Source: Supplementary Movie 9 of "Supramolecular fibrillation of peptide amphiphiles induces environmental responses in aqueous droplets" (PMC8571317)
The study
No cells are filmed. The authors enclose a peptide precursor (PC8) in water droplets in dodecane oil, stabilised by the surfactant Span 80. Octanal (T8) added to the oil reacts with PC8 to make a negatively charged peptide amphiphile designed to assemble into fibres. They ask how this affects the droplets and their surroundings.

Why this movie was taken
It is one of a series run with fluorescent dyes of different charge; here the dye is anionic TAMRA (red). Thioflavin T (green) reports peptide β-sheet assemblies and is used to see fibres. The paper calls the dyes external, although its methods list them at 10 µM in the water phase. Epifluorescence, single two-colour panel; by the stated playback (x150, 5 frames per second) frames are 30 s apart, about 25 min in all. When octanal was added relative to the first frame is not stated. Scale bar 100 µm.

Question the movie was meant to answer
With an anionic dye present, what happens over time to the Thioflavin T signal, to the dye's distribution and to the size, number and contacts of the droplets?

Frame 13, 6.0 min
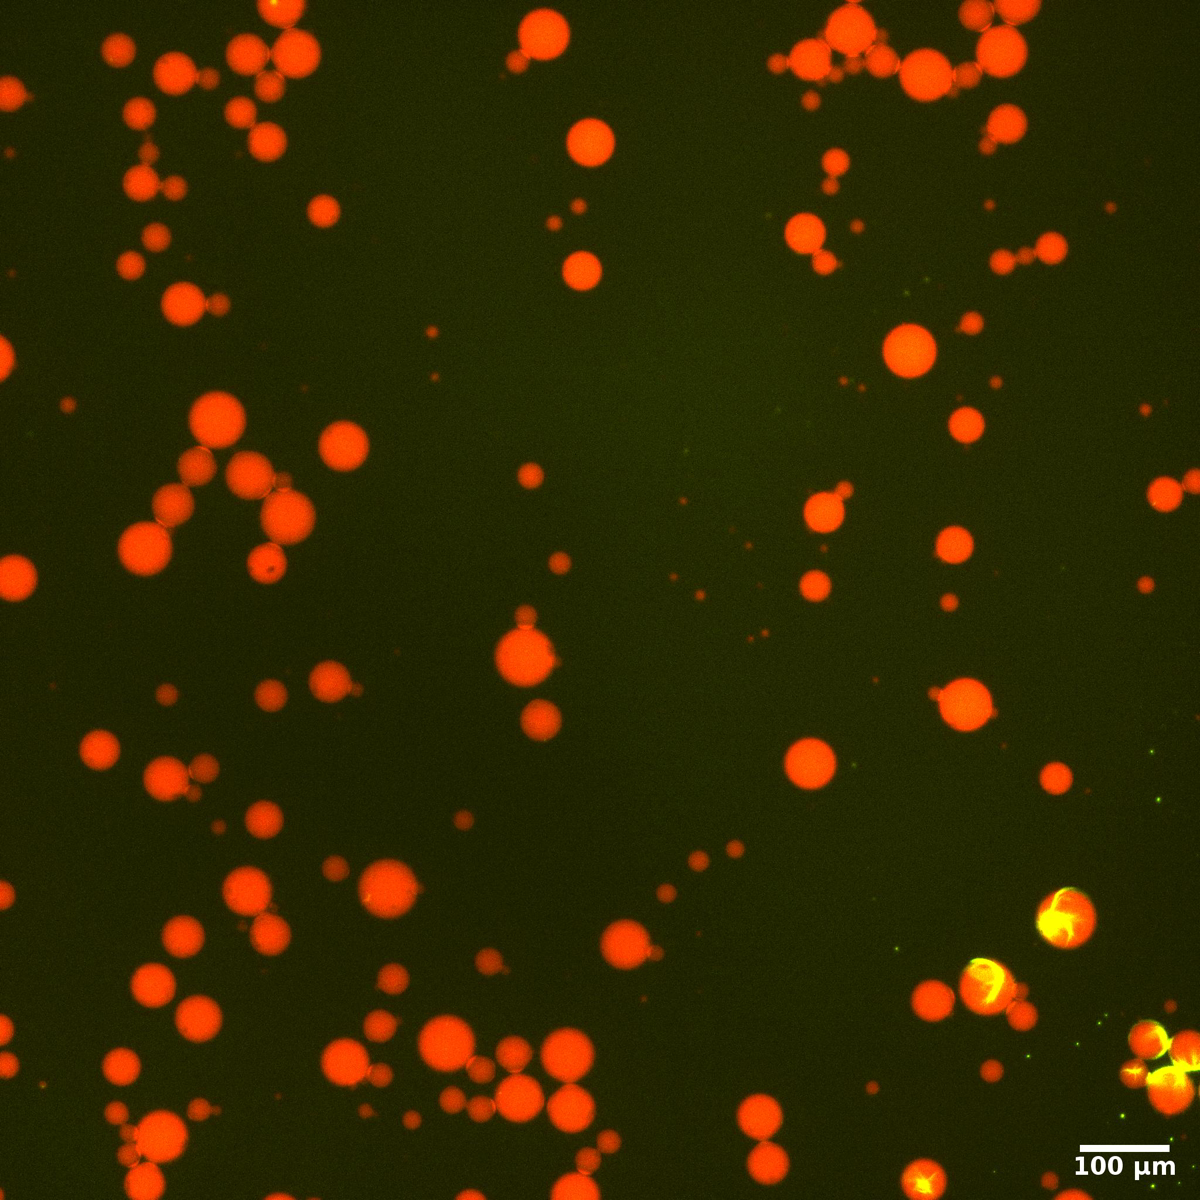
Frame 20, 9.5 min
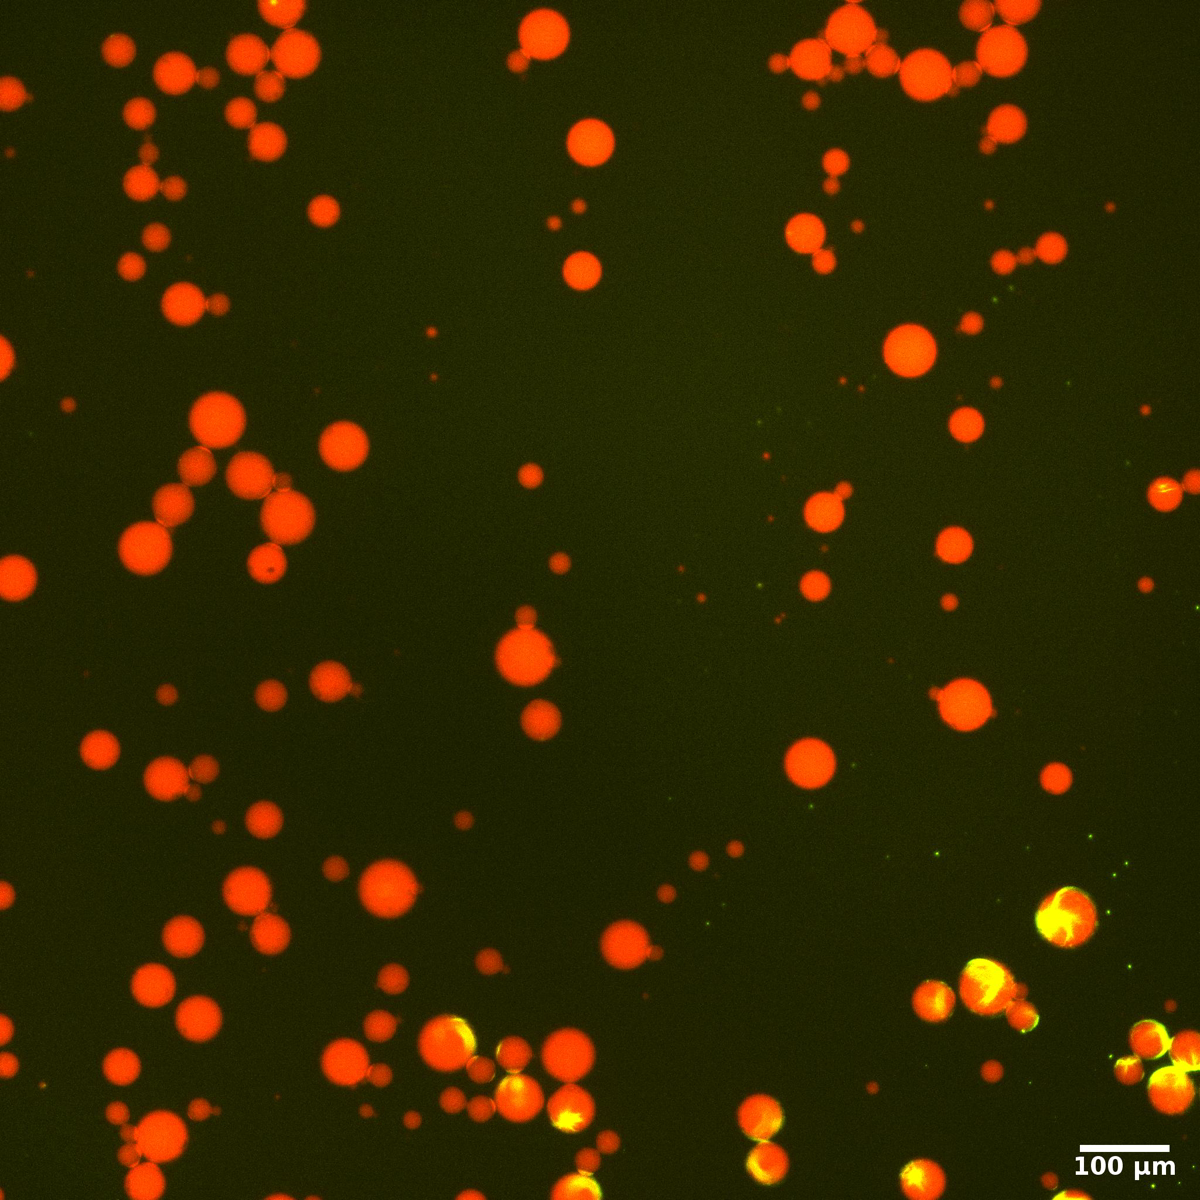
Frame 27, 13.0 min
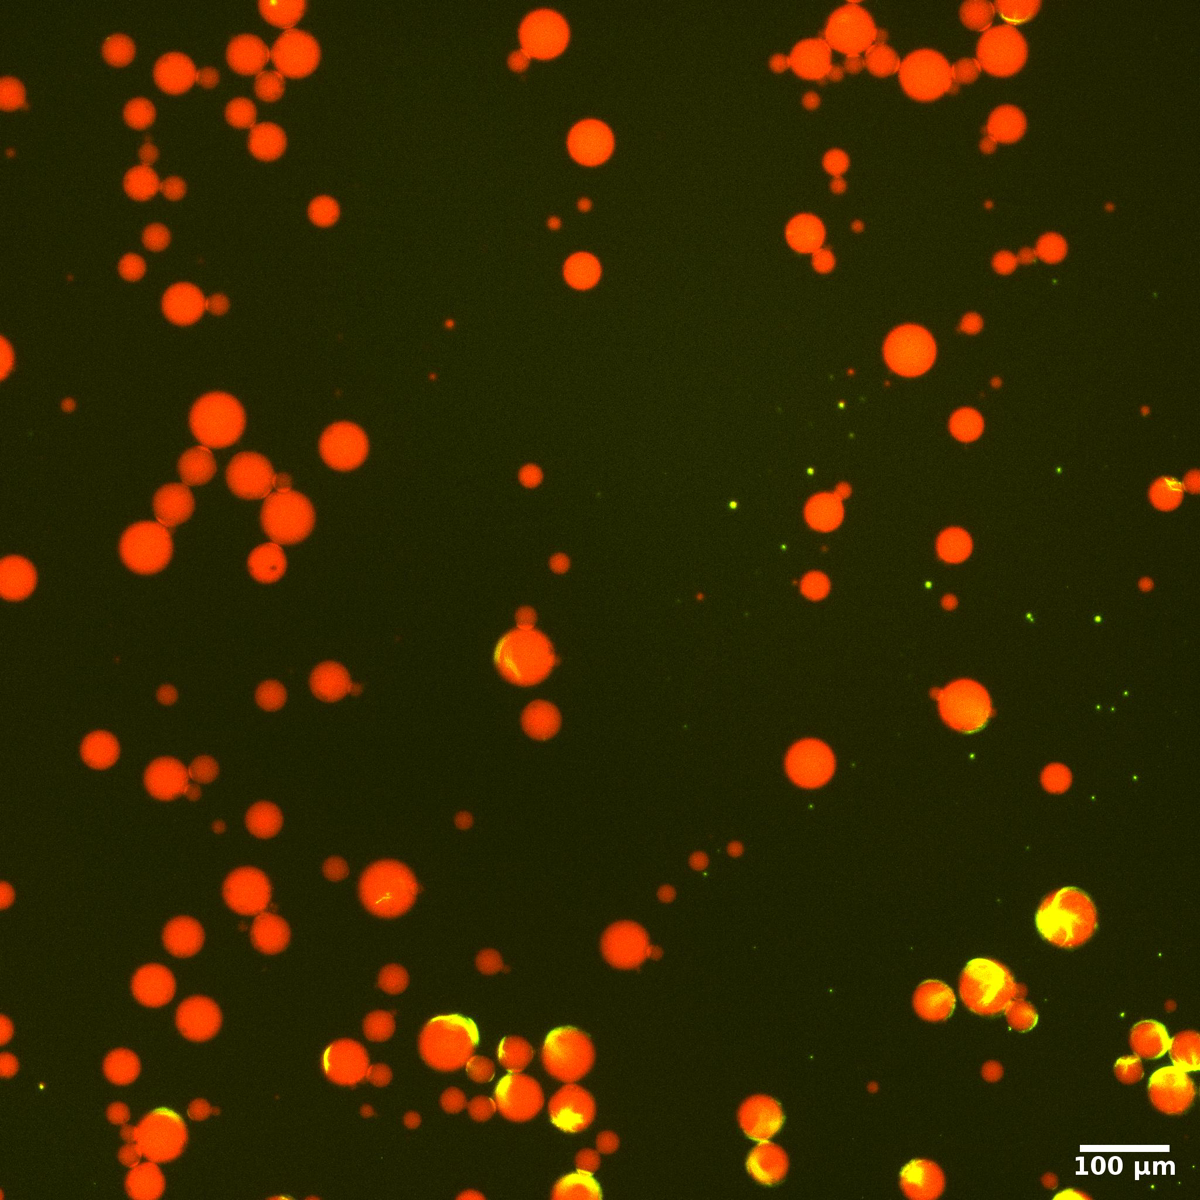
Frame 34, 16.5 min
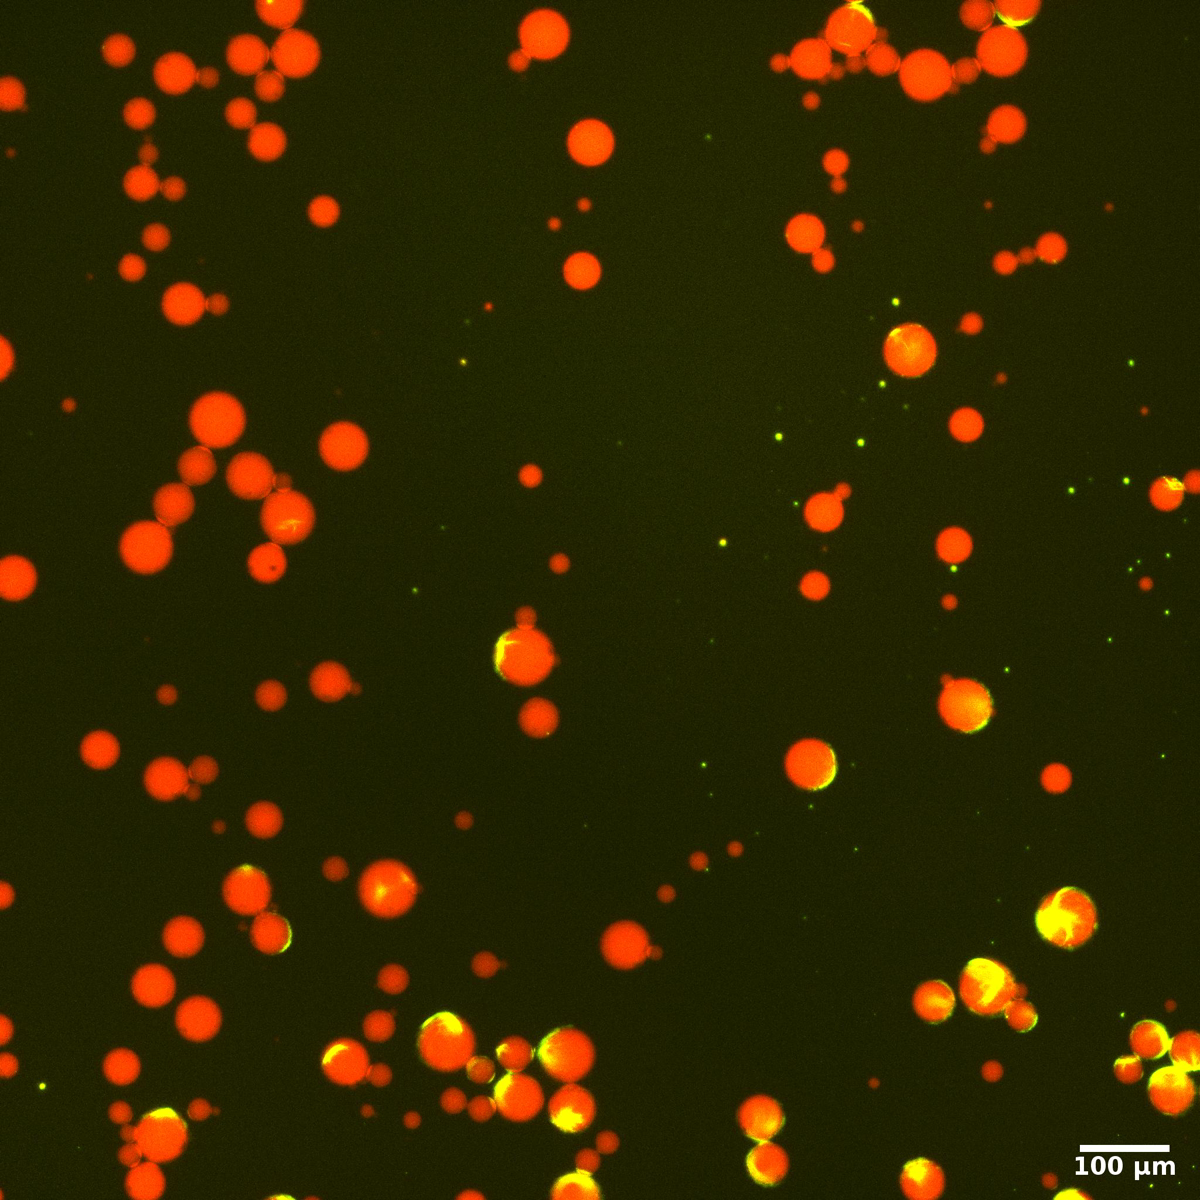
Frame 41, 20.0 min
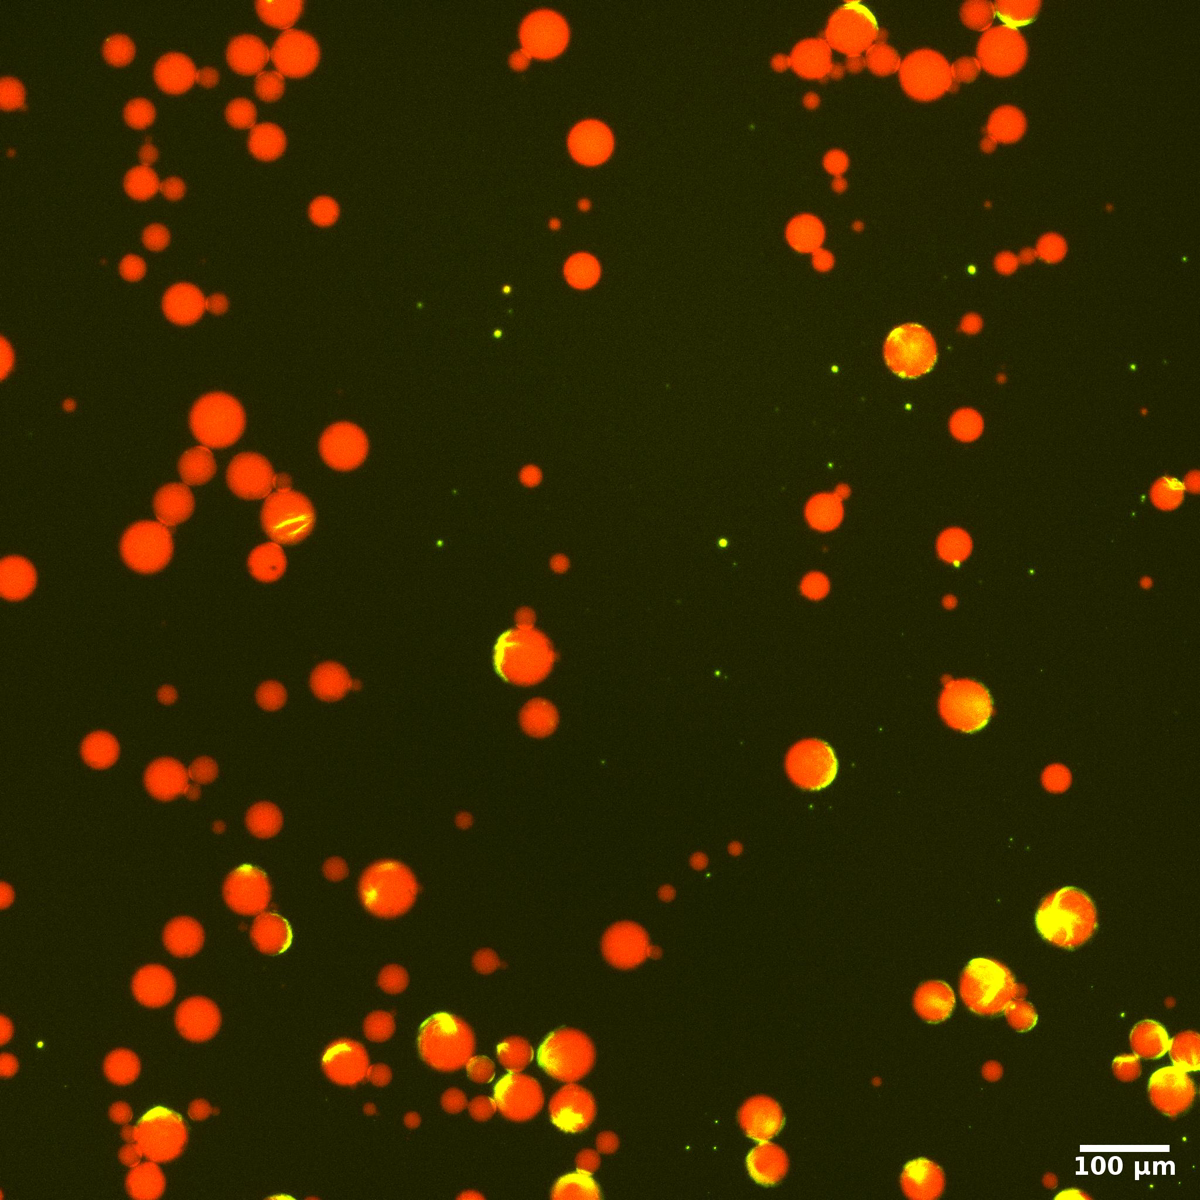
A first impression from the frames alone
Early droplets near the corner assemble in a burst; later distant ones grow a few long threads slowly. Near the corner, droplets go from a rim speck to a dense branched mass within about 30-60 s. The inner-field droplets that light later hold one or a few threads that are still growing after 10 min: the rod-bearing droplet shows a short rod at 5 min, a clear thread only by about 12 min and star-like clusters by 25 min. Inference: octanal supply falls with distance, so near droplets become strongly supersaturated and nucleate many fibres, while distant ones nucleate few that then bundle. Fibre texture would then record the local supply rate. The isolated droplet right of centre, which formed an arc within 30 s at about 16 min, does not fit cleanly, so chance or droplet size also contributes.

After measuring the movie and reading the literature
Droplets farther from the corner assemble more slowly
In this one movie, fibre signal rises in under a minute in 9 of 10 droplets near the corner where assembly starts but in only 2 of 13 far ones; the cause was not measured, and the trend was not clearly found in two sister movies.

The cause was not tested. Octanal is invisible here, its addition point in this movie is not stated, and only one TAMRA movie exists.

What is seen is a spatial trend. Fibre signal appears first at the lower-right corner and spreads across the field. After onset it rises in under a minute in 9 of 10 droplets within 500 um, 6 of 11 at 500-800 um and 2 of 13 farther away. Distance predicts growth with diameter held constant, and with the corner cluster removed. Two take-off times were corrected by eye and the trend held. Onset time adds little beyond distance, though the two are closely tied.

The trend has limits. Among the 13 droplets within 700 um it is not significant, so it comes mainly from the far field. Several middle and far droplets rise fast, and one fills with signal and rim puncta.

The reader explained this by many nuclei near and few far. The evidence is mixed. Most near droplets start from one or two bright sites (8 of 10; 17 of 27 elsewhere), but the number of bright maxima in the first two minutes, and the lit area, do fall with distance. Maxima may be branches of one mass. Nucleus number is unresolved.

The rod droplet fits the reader's description of slow growth: a rod at 4.5 min, about six times more signal at 11.5 min, and a large mass later. A blurred spot was there from frame 2. A comparable speck near the corner led to take-off at 4-5 min. These few droplets hint that a visible assembly alone is not enough for fast growth; no more can be claimed.

Other movies do not settle it. Movies 2 and 7b have fronts without a fall of growth along them. Movie 7b covers too little distance to count against the claim. Movie 2 covers enough, but its front is about four times faster and it shows only a weak fall with onset time. Their droplets show more foci (medians 6 and 7 against 2), so sample or dye may also set texture. Movie 11, without octanal, shows no fibres in the frames viewed.

The source paper reports the diffusion-dependent front (Fig. 2d) and includes this experiment in Supplementary Fig. 8-10, without growth rate or texture against distance in what was examined. Faster supply giving faster growth would be expected chemistry. Verdict: a counted gradient in one movie, a plausible but untested supply cause, and texture as a record of supply unproven.

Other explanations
(a) Chance nucleation or pre-existing assemblies shape individual droplets: about 50% as a contributor, alongside supply. For: a fibre-filled droplet in frame 1, specks from frame 2 in 103 and 166, the exceptions above. Against: alone it gives no spatial trend.
(b) Crowding, contact, or octanal used up by upstream droplets: about 25%; not separated from distance.
(c) Focus or uneven illumination: about 10%. Against: the scale-free rise time shows the trend, and baseline brightness does not vary with distance (rho -0.13, p=0.48). Direct focus was not measured.
(d) Lateness itself, such as ageing or bleaching: about 10%. Onset adds little beyond distance, but the two are tied at 0.80.
(e) Droplet size: about 3%; not associated with growth rate.

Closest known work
Nearest: PMC8571317 (source, opened): same system, front, autocatalysis and slow bundling. New here: a per-droplet growth rate against distance in one movie.
PMC9143811 (opened, passages): lysozyme amyloid in water-in-oil droplets by ThT; lag varies with volume; cites Knowles 2011 on propagation from single nuclei (not opened). No reactant gradient through oil.
PMC9983003 (abstract opening only): homopeptide nucleation rises with supersaturation.
PMC4383010 (abstract only): formation conditions tune a gelator network. Six searches gave no closer paper; this is a limited search.

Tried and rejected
Corrections to my first report: it gave foci at 0.5 min as if at 1 min and left out the stronger falls; it omitted lit area; it quoted 1,277 for droplet 103, a value that belongs to droplet 82 (103 was 843 at frame 22); it called the rod dormant, whereas it grew slowly; it treated Movie 7b as evidence against. Droplet 49 was mistimed at 7.5 min (take-off about 15.5) and 103 timed from its seed; both were corrected by eye and the tests rerun. The first onset rule failed. Sixteen weak or passing signals were removed by hand. The bright-area mask pipeline was a weak positive control (Movie 9 rate vs position -0.38, norm rate p=0.10) and was replaced by circles (Movie 9 -0.77 to -0.84). Circle sets include empty circles; Movie 2 droplets move and merge, so its circles are less reliable. Linear and squared distance fit onset about equally (r2 0.54, 0.50).

